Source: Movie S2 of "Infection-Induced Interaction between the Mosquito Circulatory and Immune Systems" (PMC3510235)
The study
The authors label immune cells (hemocytes) inside living adult female Anopheles gambiae (G3 strain, normally 5 days old), challenge the mosquitoes with bacteria, malaria parasites or immune elicitors, and examine the tissue around the heart, a tube along the dorsal midline of the abdomen.

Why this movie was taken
It is an intravital time-lapse of one part of the abdomen around the heart's ostia (valves) in a restrained, live mosquito injected with GFP-expressing E. coli (OD600 = 4) just before recording. Hemocytes were labelled beforehand with injected CM-DiI (red). The labels identify only the red signal; green bacteria were also recorded in the experiment, but may not be displayed here. Dorsal view, anterior toward the top; widefield fluorescence. Images were taken every 5 s; playback is 2 min of real time per second. Scale bar 100 µm. The file opens with a title card and ends with two stills side by side, labelled 0 and 48 min post-infection; these cards are not part of the continuous recording.

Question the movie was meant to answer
What do hemocytes in the region around the heart valves do, if anything, after bacteria are injected?

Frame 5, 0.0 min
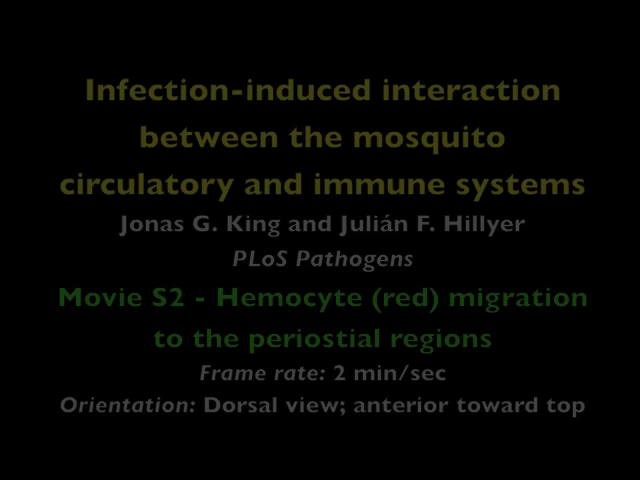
The system is the open circulation of an adult mosquito and the immune cells it carries. The heart, a muscular tube under the dorsal cuticle of the abdomen, contracts in waves and pumps hemolymph through the body cavity. Paired ostia in the abdominal segments admit hemolymph when the heart pumps toward the head; mosquito hearts also periodically reverse direction. Because returning hemolymph converges on these valves, the tissue around them is a place where blood-borne bacteria pass at high density. Hemocytes, some circulating and others attached to tissues, bind, engulf and kill such microbes; CM-DiI, a lipophilic dye, marks them here.

The experiment asks whether infection changes how many hemocytes occupy these periostial regions. Cells could arrive by being carried in the flow and sticking, or by crawling over nearby tissue, and the two should look different: sudden appearance and arrest versus slow, continuous displacement. Cells dividing in place, or labelled cells shifting into focus as the abdomen moves, could also raise the count.

No tissue is visible yet, only the title card, so the starting state of the hemocytes cannot be judged. The card's word "migration" is the authors' interpretation, which the recording still has to support.

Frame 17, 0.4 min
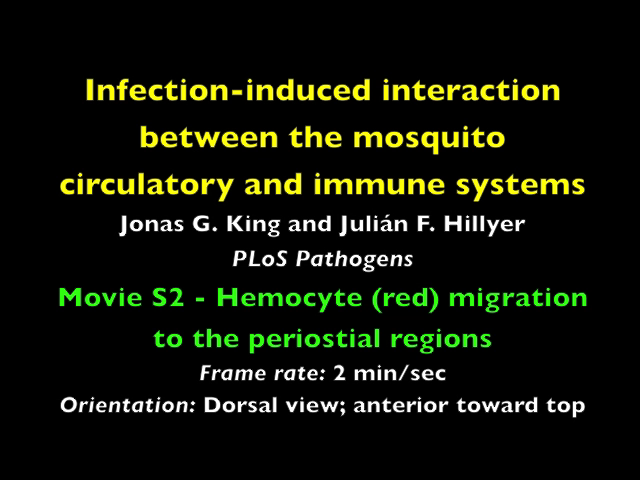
The mosquito's hemocytes and heart are still out of view. Only the title card has faded in, so these 0.4 min say nothing about the response to the bacteria and should not be counted as time after infection.

The 5 s sampling will shape what can be read later. Mosquito hearts are known to beat roughly once or more per second, so each interval probably spans several contractions. A hemocyte carried in the flow would therefore show up in a single frame at most, whereas one that stays put over successive frames has probably attached to tissue. This recording should reveal settling and slow crawling well, but it will rarely catch the path a cell took to get there.

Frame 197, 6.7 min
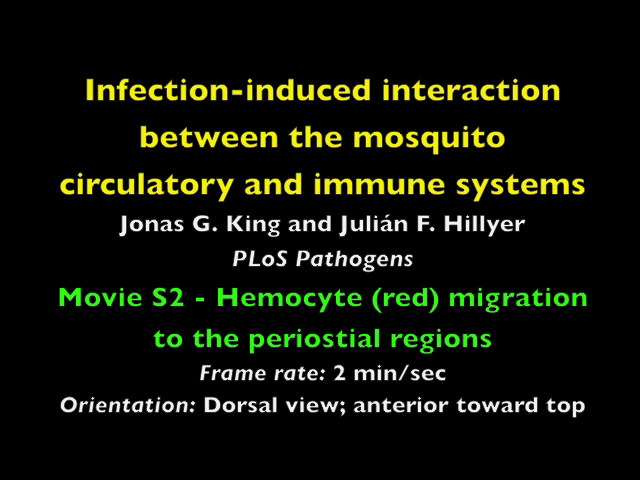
The mosquito's hemocytes and heart are still hidden behind the title card, which is only starting to fade at 6.7 min, so nothing about the response to *E. coli* can be read from this interval. The time labels are therefore running at least 6.7 min ahead of the recording, and any rate of hemocyte arrival should be counted from the first frame that shows tissue.

That first frame will not be a true uninfected baseline, because the bacteria were injected just before imaging and the heart has probably already spread them through the hemolymph. Hemocytes seen beside the ostia at the start could be residents attached before infection or very early arrivals, and this movie alone may not separate the two. The stronger evidence will be cells that join those sites later and stay.

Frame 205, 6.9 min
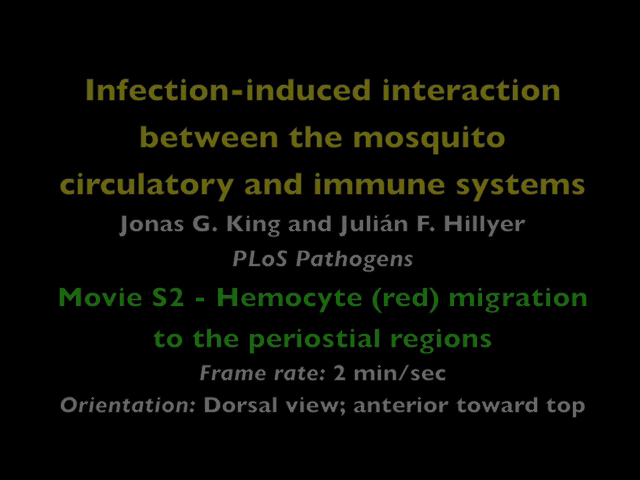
The mosquito's hemocytes and heart remain out of view as the title card fades toward black, so this interval gives no evidence about recruitment, adhesion or the fate of the bacteria. The offset between the time labels and the actual recording is now at least 6.9 min.

If the recording also fades in, CM-DiI signal that rises across the whole field at once would be an editing effect, not hemocytes arriving. A cell joining the periostial tissue should instead add a discrete labelled spot beside an ostium while its neighbours stay equally bright. CM-DiI sits in membranes, so a clump of hemocytes could merge into one bright patch in widefield. Growth of such a patch would then probably be a better guide to accumulation than a count of separate cells.

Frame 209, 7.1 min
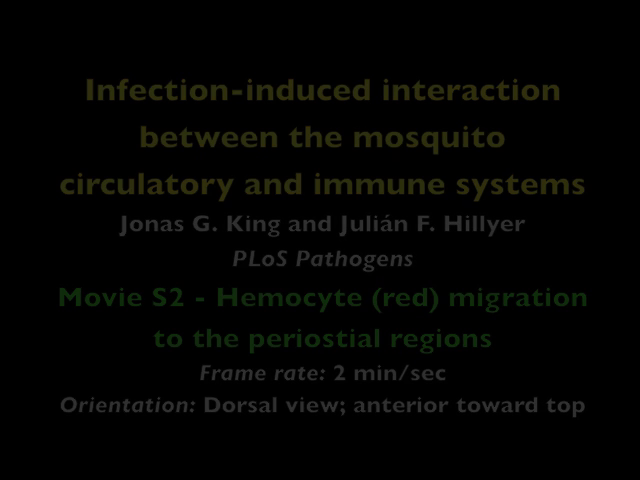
The mosquito's hemocytes and heart are still out of view. The title card has faded almost to black, and no CM-DiI-labelled cell or tissue shows beneath it even when the frame is brightened, so this interval says nothing about the response to *E. coli*. The darkness is not an absence of hemocytes, and the labels now run at least 7.1 min ahead of the recording.

When tissue appears, the spread of labelled cells will matter as much as their number. If hemocytes are drawn to or held at the valves, they should build up beside the ostia more than along the heart between them. A similar rise everywhere would fit a general increase in adhesion, or in circulating cells, just as well.

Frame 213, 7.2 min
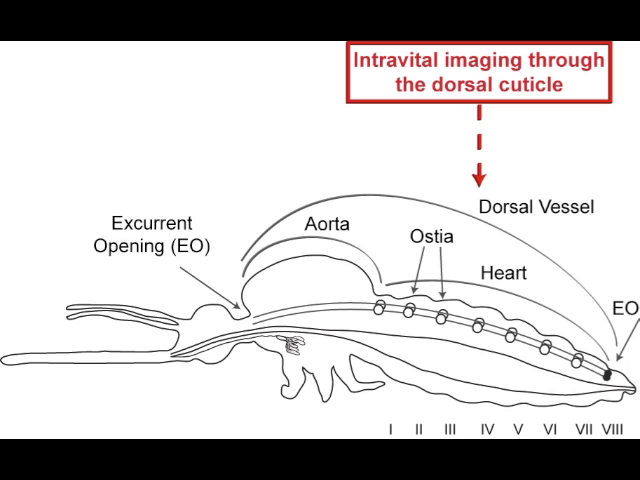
The living mosquito is still not in view. A drawing has replaced the title card, so it supplies anatomy but no evidence about the response to *E. coli*, and the labels now run at least 7.2 min ahead of the recording.

The drawn dorsal vessel is an aorta in the thorax continuous with a heart along the abdomen, with seven pairs of ostia and excurrent openings at the head and at the abdominal tip. An outlet at each end fits a heart that reverses. From other work, the abdominal ostia take in hemolymph during headward pumping, while the pair at the thorax–abdomen junction does so during rearward pumping.

Because the heart lies just under the dorsal cuticle, it can be imaged with the body wall intact and circulation running. If hemocytes gather at the valves, they should form paired groups flanking the midline, repeating once per abdominal segment.

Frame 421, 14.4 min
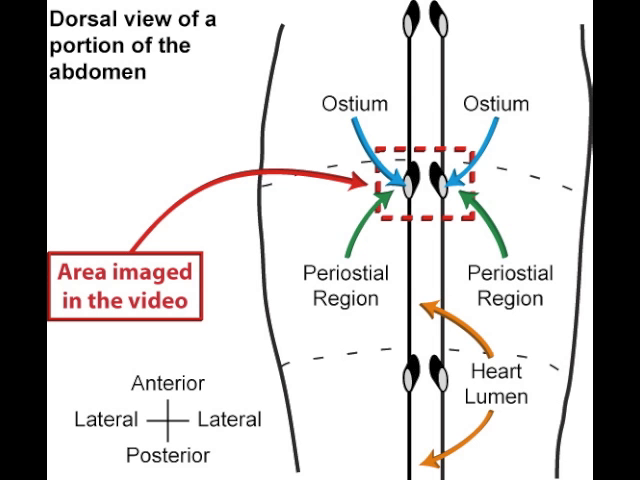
The living mosquito is still not in view. A second drawing has replaced the first, so hemocyte behaviour remains unknown and the labels run at least 14.4 min ahead of the recording.

The drawing places each ostium in the heart's side wall near a segment boundary, with a lip projecting forward into the lumen. That shape would probably steer incoming hemolymph toward the head and help close the valve when flow reverses. The periostial region lies just outside the opening, so hemocytes attached there would meet bacteria as hemolymph enters the heart, without having to sit inside the pumping tube.

The marked imaging area holds only one ostial pair. This corrects my earlier expectations: the recording cannot show a pattern repeating in each segment, and it covers little of the heart between valves. The useful test will be whether cells collect on both sides of the midline, next to the valves, rather than evenly across this small area.

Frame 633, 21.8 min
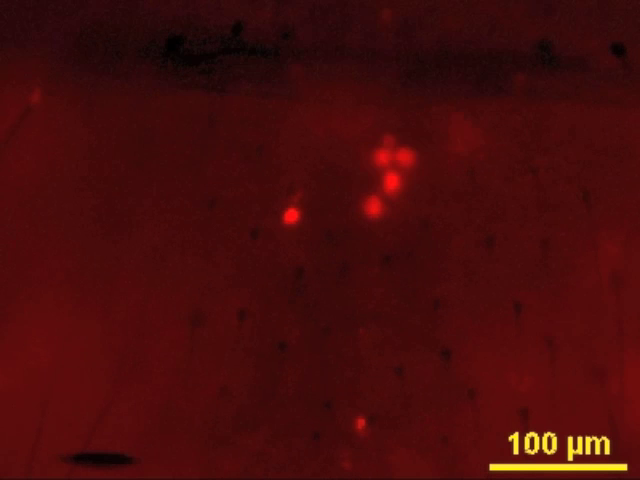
The mosquito's periostial tissue already holds a small group of hemocytes, the first look at the living system. CM-DiI marks four bright cells and a fainter one clustered on one side of the midline. A single bright cell lies roughly 60 µm away on the other side, and a small, weaker spot sits further posterior, near the midline. The two anterior groups probably flank the heart at the ostial pair, just behind what looks like a segment boundary, although neither the heart wall nor the valves can be seen directly.

The uneven start suggests that the two sides need not hold equal numbers. These cells could be residents or early arrivals, and one frame cannot show whether they are attached. The cluster is still resolvable into individual cells, so new additions should be countable for now. A dim patch lateral to the cluster is too blurred to count. Bacteria are not displayed, so uptake cannot be judged.

The recording has only just begun, within the last 20 s or so, so this arrangement is effectively its starting state.

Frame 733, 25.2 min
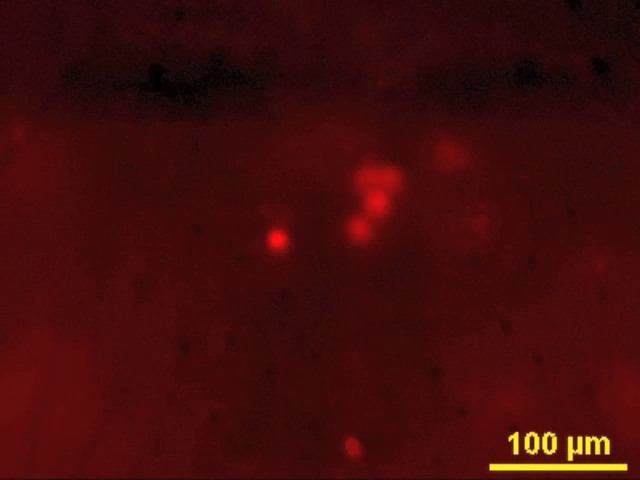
The hemocytes beside the heart are holding their positions, with no lasting addition over this 3.4 min on the labels, which at the stated playback rate is nearly 7 min of recording. The four bright cells and their fainter neighbour keep the same arrangement, and the solitary cell stays about 60 µm across the midline from them. They usually shift together by up to about 20 µm, and at 24.2 min the abdomen lurches rearward by some 40 µm or more and leaves focus, yet the same formation returns. Holding formation through this and so many heartbeats strongly suggests that they are attached. The cluster's merged look at 25.2 min is defocus, not aggregation.

The solitary cell carries a thin process, roughly 10 µm long, pointing forward and toward the midline, perhaps an adhesive extension or labelled material beside it. About 30 µm anterior to the cluster, on its midline side, a faint small spot keeps vanishing and returning to the same place. A small cell or fragment held on moving tissue fits this better than repeated passing cells.

Lateral to the cluster, a diffuse patch changes shape without the attached cells moving. CM-DiI marks hemocytes selectively in mosquitoes (PMC6121077), so it may be hemocytes lying deeper on mobile tissue; its number of cells cannot be read.

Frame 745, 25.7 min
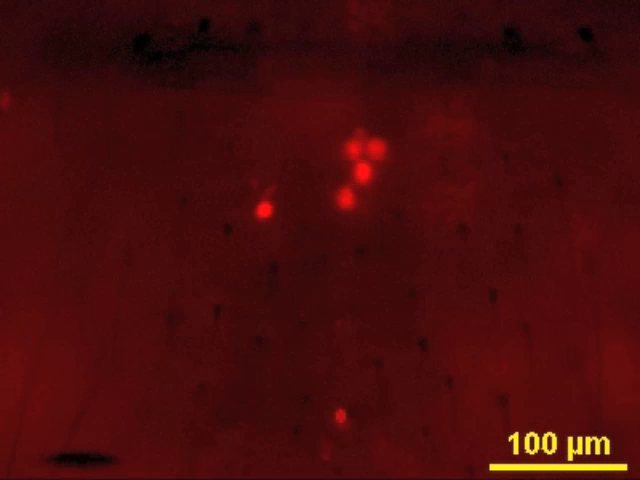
The hemocytes beside the heart stay attached, and none has joined them to stay. As the abdomen comes back into focus, the cluster separates again into the same four bright cells and fainter anterior neighbour, which supports the earlier reading that its merging was defocus. The group, solitary cell, posterior spot and cuticle all shift forward by about 20 µm within roughly 12 s, while the gap across the midline stays near 60 µm. That is body movement, not crawling.

The solitary cell's thin process keeps its direction through the sharp frames, with a faint speck beside it. Its persistence favours a real extension or adhering labelled material over a passing cell.

A small spot shows again anterior to the cluster on its midline side at 25.3 min, and is gone in the next views. It lies where the faint spot came and went several times before, so a small labelled object swinging or moving through focus is likelier than a new hemocyte carried past. The lateral patch also changes shape and fades within seconds, so neither gives a sign of recruitment yet.

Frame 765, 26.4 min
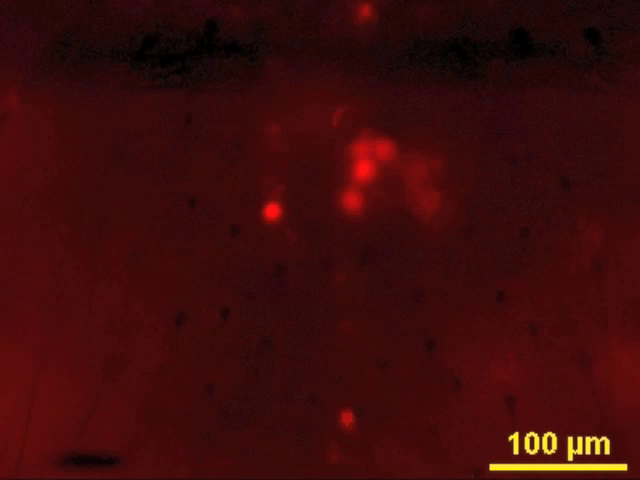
The hemocytes beside the heart remain attached, and no new cell has yet stayed among them. Around 25.8 min the abdomen lurches rearward by roughly 40–50 µm and is back within about 12 s. The cluster, solitary cell and posterior spot travel together and return in the same arrangement, so their adhesion withstands a sharp body movement as well as the heartbeat. In the sharpest frames, at 26.1 and 26.3 min, the cluster is still four bright cells plus the small anterior one, and the solitary cell keeps its forward process.

At 26.4 min a thin curved speck appears anterior to the cluster, where the faint recurring spot has been seen all along, so it is probably that object in another position rather than a newcomer. A bright spot just beyond the segment boundary is likewise not the first there, since labelled material has come and gone at that site since about 24.7 min. Both seem to be loosely held or moving objects, but hemocytes carried in hemolymph cannot be excluded for the second.

The lateral patch brightens as the cluster blurs and weakens when it sharpens, so it lies deeper. That does not tell whether it is tissue or out-of-focus hemocytes.

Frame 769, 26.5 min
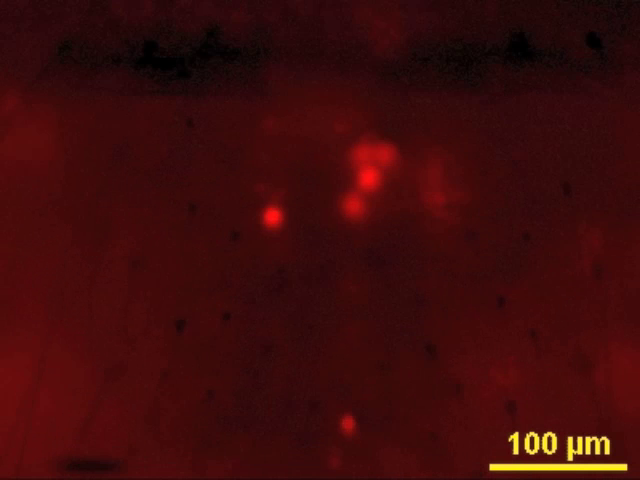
The attached hemocytes stay in place, and nothing new has joined them. Within about 16 s the bright spot beyond the segment boundary gives way to a diffuse haze, and the curved speck anterior to the cluster dims to a faint spot close to where it lay. The cluster is about as blurred as before, so a change of the whole focal plane does not explain these losses. The anterior object has dimmed and returned at this site many times, so it is probably still there and riding on tissue that moves with the heartbeat. The material beyond the boundary may be held in a similar way or may have drifted off, since 5 s sampling cannot show its path.

The four bright cells, the solitary cell and the posterior spot shift rearward together by about 4 µm, which is body movement. The lateral patch fades and changes shape while the cluster stays blurred, so focus alone does not control its brightness. Labelled cells or other material on independently moving tissue below would explain that.

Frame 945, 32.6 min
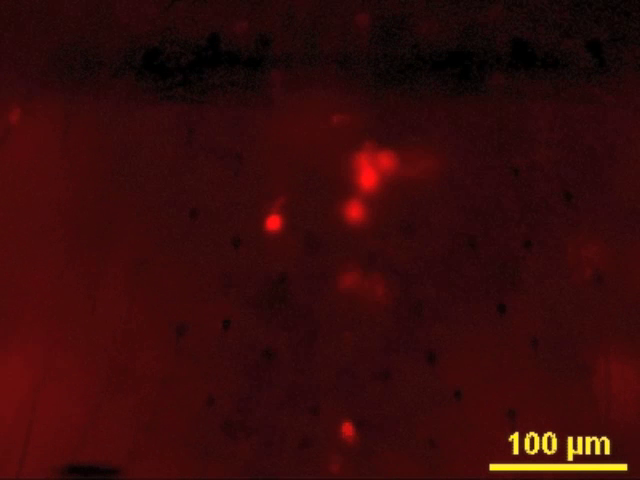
A first newcomer has probably reached the heart, while the attached hemocytes hold their places for about 12 min of recording. The four bright cells keep nearly the same arrangement with the small anterior one, and the solitary cell keeps both its forward process and its roughly 60 µm separation.

The change comes from the diffuse material lateral to the cluster. By 28.9 min it is two patches. The rear one, nearly 50 µm from the cluster's rear cell, stays there for almost 5 min of recording, granular and swinging. From about 31.5 min it appears closer to the midline in successive views, very faint in some, and at 32.3 min a compact bright spot stands near the midline about 50 µm behind the cluster. It spreads again by the last frames. If these are one object, a hemocyte or small clump came in from the side by some 50 µm in under 2 min. That is gradual enough not to be a sudden capture from flow, but it seems fast for crawling alone, so drag by moving tissue may help.

The faint spot anterior to the cluster keeps dimming and returning at one place, as a small tethered cell or fragment would.

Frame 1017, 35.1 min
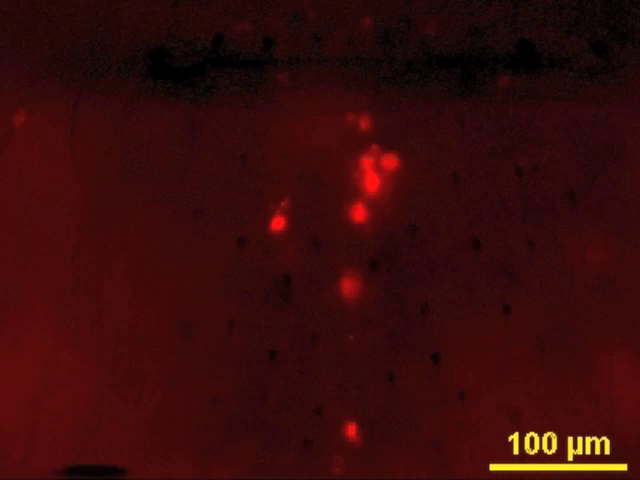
A labelled hemocyte, or a small clump, is holding near the midline about 50 µm behind the original cluster, the first addition to this tissue. In most views it is compact and keeps its distance from the cluster. In others, such as 33.4 and 34.8 min, it lies further from the midline and looks broad and granular, but it returns to the same compact place each time. Repeated return suggests a cell attached to something that moves outward and back, probably the heart wall with each beat, which also explains its changing outline.

A second arrival appears anterior to the cluster. At 34.1 min a spot shows about 40 µm forward and lateral of the cluster, and in the next two views it is nearer the midline, ending about 10 µm from the faint spot already there. It then stays as a bright partner to that spot, although both change shape together. It took about 24 s to come in, though part of this path may be the same swing.

The patch lateral to the cluster draws inward over this interval until it overlaps the cluster's outer edge, so a deeper cell may be settling beneath it. The original cells otherwise stay put.

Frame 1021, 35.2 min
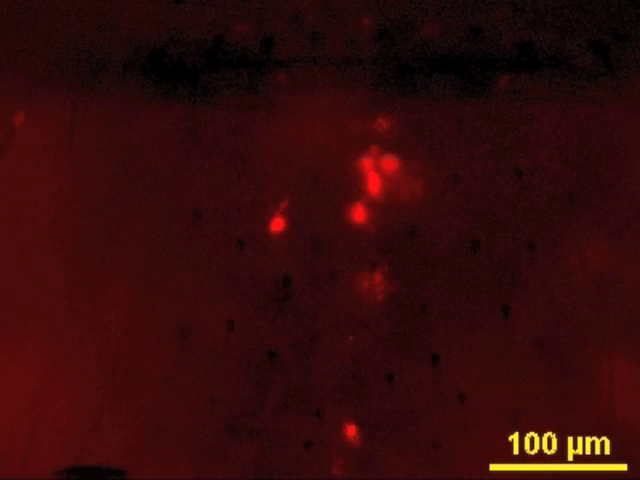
The newcomer behind the cluster swings outward again while the original cells barely move. Within about 16 s its compact spot shifts roughly 15–20 µm away from the midline and spreads into a dim patch with several small parts. The cluster, solitary cell and far posterior spot stay sharp, so neither whole-body movement nor a general loss of focus explains this. The same outward, broken-up form has appeared several times since 32.9 min and was followed each time by return to the compact place, so it is better read as one phase of a repeated movement than as loss of attachment.

The material anterior to the cluster moves about 13 µm in the same direction and dims to a ring-like outline. Their shared direction fits cells held on the same side of a tube that widens and narrows, or on another deep organ that slides independently of the original cells. The broken outlines probably come from motion or depth rather than from cells falling apart.

The lateral patch shows beside the cluster at the same moment, so something under or beside the cluster probably swings outward too.

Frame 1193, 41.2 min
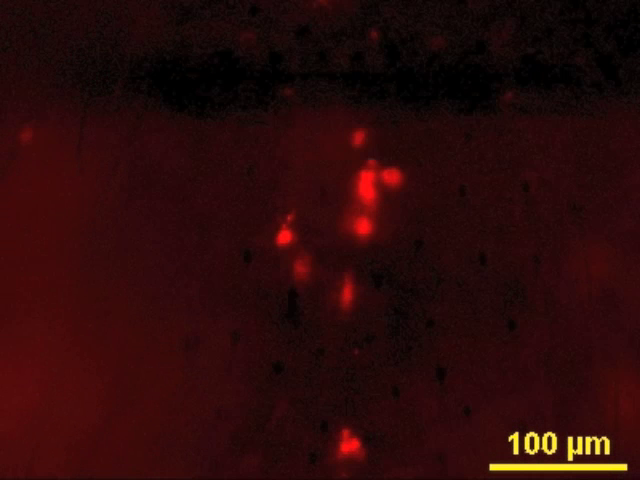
Labelled hemocytes are accumulating around the valves and moving with the heart. On the solitary cell's side, a granular patch appears about 75 µm behind that cell at 36.8 min. A patch lies beside the cell at 37.0 min and is a compact spot by 37.1 min, after which one stays about 25–30 µm from it. If these are one object, it arrived within about 40 s, much faster than the first newcomer. Rapid transport in hemolymph followed by capture fits best.

This companion and the midline cell across from it then move in opposition. They are compact and about 40 µm apart in some views, granular and up to 80–87 µm apart in others, switching within seconds and many times through 41.2 min. That is strong evidence for cells attached to opposite sides of a heart wall that widens and narrows. The anterior spot dims and swings with them.

The posterior spot enlarges abruptly at 37.7 min, its labelled signal rising about 1.6-fold within 12 s and then becoming lobed. A cell joining it explains this; division would be too slow and would not add label.

The cluster's middle cell closes to about 9 µm from its inner anterior neighbour, having begun about 22 µm away. It may have crept, or a deeper cell may have settled beside it.

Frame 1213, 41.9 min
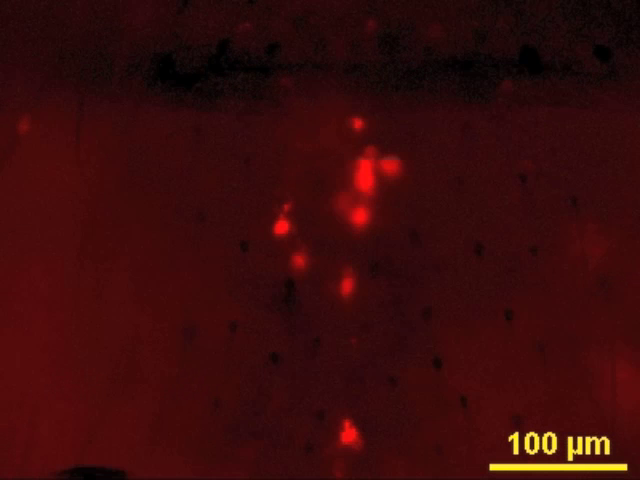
The heart's beating continues to carry the attached hemocytes outward and back. The pair behind the original cluster sits compact, about 38 µm apart across the midline, then spreads outward and dims, reaching about 70 µm at 41.3 min, and narrows again. Smaller spreads, to about 50 and 46 µm, follow at 41.6 and 41.8 min, and the anterior spot shifts laterally by up to about 20 µm in step. Opposite movements in step fit cells held on both walls of a tube caught at different phases of its beat, rather than material drifting in hemolymph.

At 41.8 min all three look doubled, probably because the exposure caught each at two wall positions. The "several parts" seen at 35.2 min may likewise have been one moving cell.

Within the cluster, a middle cell also swings laterally by several micrometres, so not all of that group sits on still tissue. A faint patch beside its rear cell shows at 41.9 min, as it did near 41.0 min, in views where the pair is drawn together. It is probably another labelled object moving with the heart, but it is too weak to count as an addition.

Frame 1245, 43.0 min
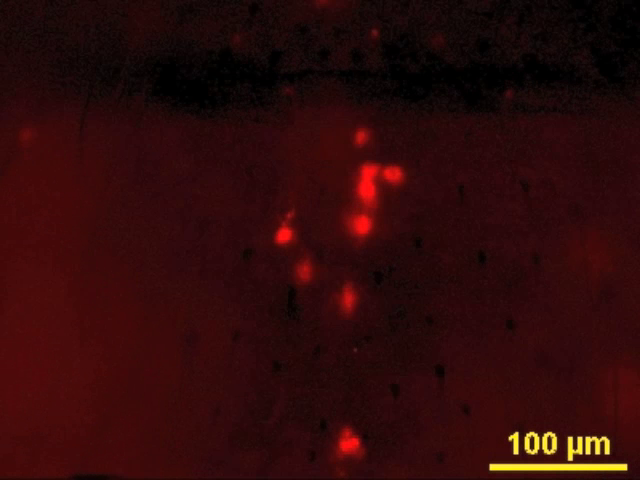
The valve-side hemocytes stay attached while the heart keeps moving beneath them, and no lasting addition is clear in this interval. The pair behind the original cluster alternates between about 33–39 µm apart and wider spacings: about 68 µm at 42.0 min, 50 µm at 42.2 min and nearly 80 µm at 42.6 min, when both cells dim and break up. The anterior cell swings outward and back with them. The intermediate spacings strengthen the reading of cells riding on the heart wall or its attached tissue, although sparse sampling cannot give the duration of one beat.

The cluster's middle cell is drawn laterally at 42.6 min while its rear neighbour and the solitary cell move much less, suggesting that the group spans tissues of different mobility. All of them survive another abdominal lurch near 42.5 min, when the cluster only briefly blurs together.

The faint patch beside the cluster's rear cell is absent in many views but shows again at 42.5 min, with the pair drawn together. An object that returns with the heart's phase is more likely held there than passing. The posterior group remains lobed, consistent with retained cells.

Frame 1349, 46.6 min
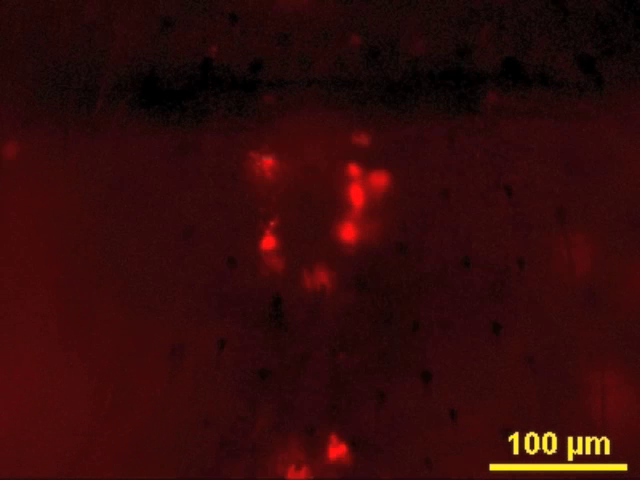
A hemocyte, or a small clump, is arriving at the valve region opposite the original cluster. A deep, diffuse patch about 80 µm lateral and 70 µm anterior to the solitary cell is present from 44.7 to 45.6 min. It then appears progressively nearer the midline from 45.8 min and is a compact bright spot at 46.3 min, a net path of about 90 µm in little more than a minute of recording. By 46.6 min it is granular again, about 55 µm anterior to the solitary cell. The granular form matches what the heart-riding cells show in their outward phase, so it need not mean many cells. If the views follow one object, stepwise approach over a minute fits rolling or dragging along tissue, helped by flow or heart motion, better than one sudden capture.

The later-arriving pair keeps swinging. The companion still returns to its earlier places, but from about 45.4 min the midline cell also moves lengthwise by up to about 40 µm between views, and is on average further forward. Its supporting tissue may now move along the body axis, or its adhesion may be slipping; flow direction is not visible.

Another patch appears beside the posterior group only at 46.5–46.6 min, so its retention is unknown.

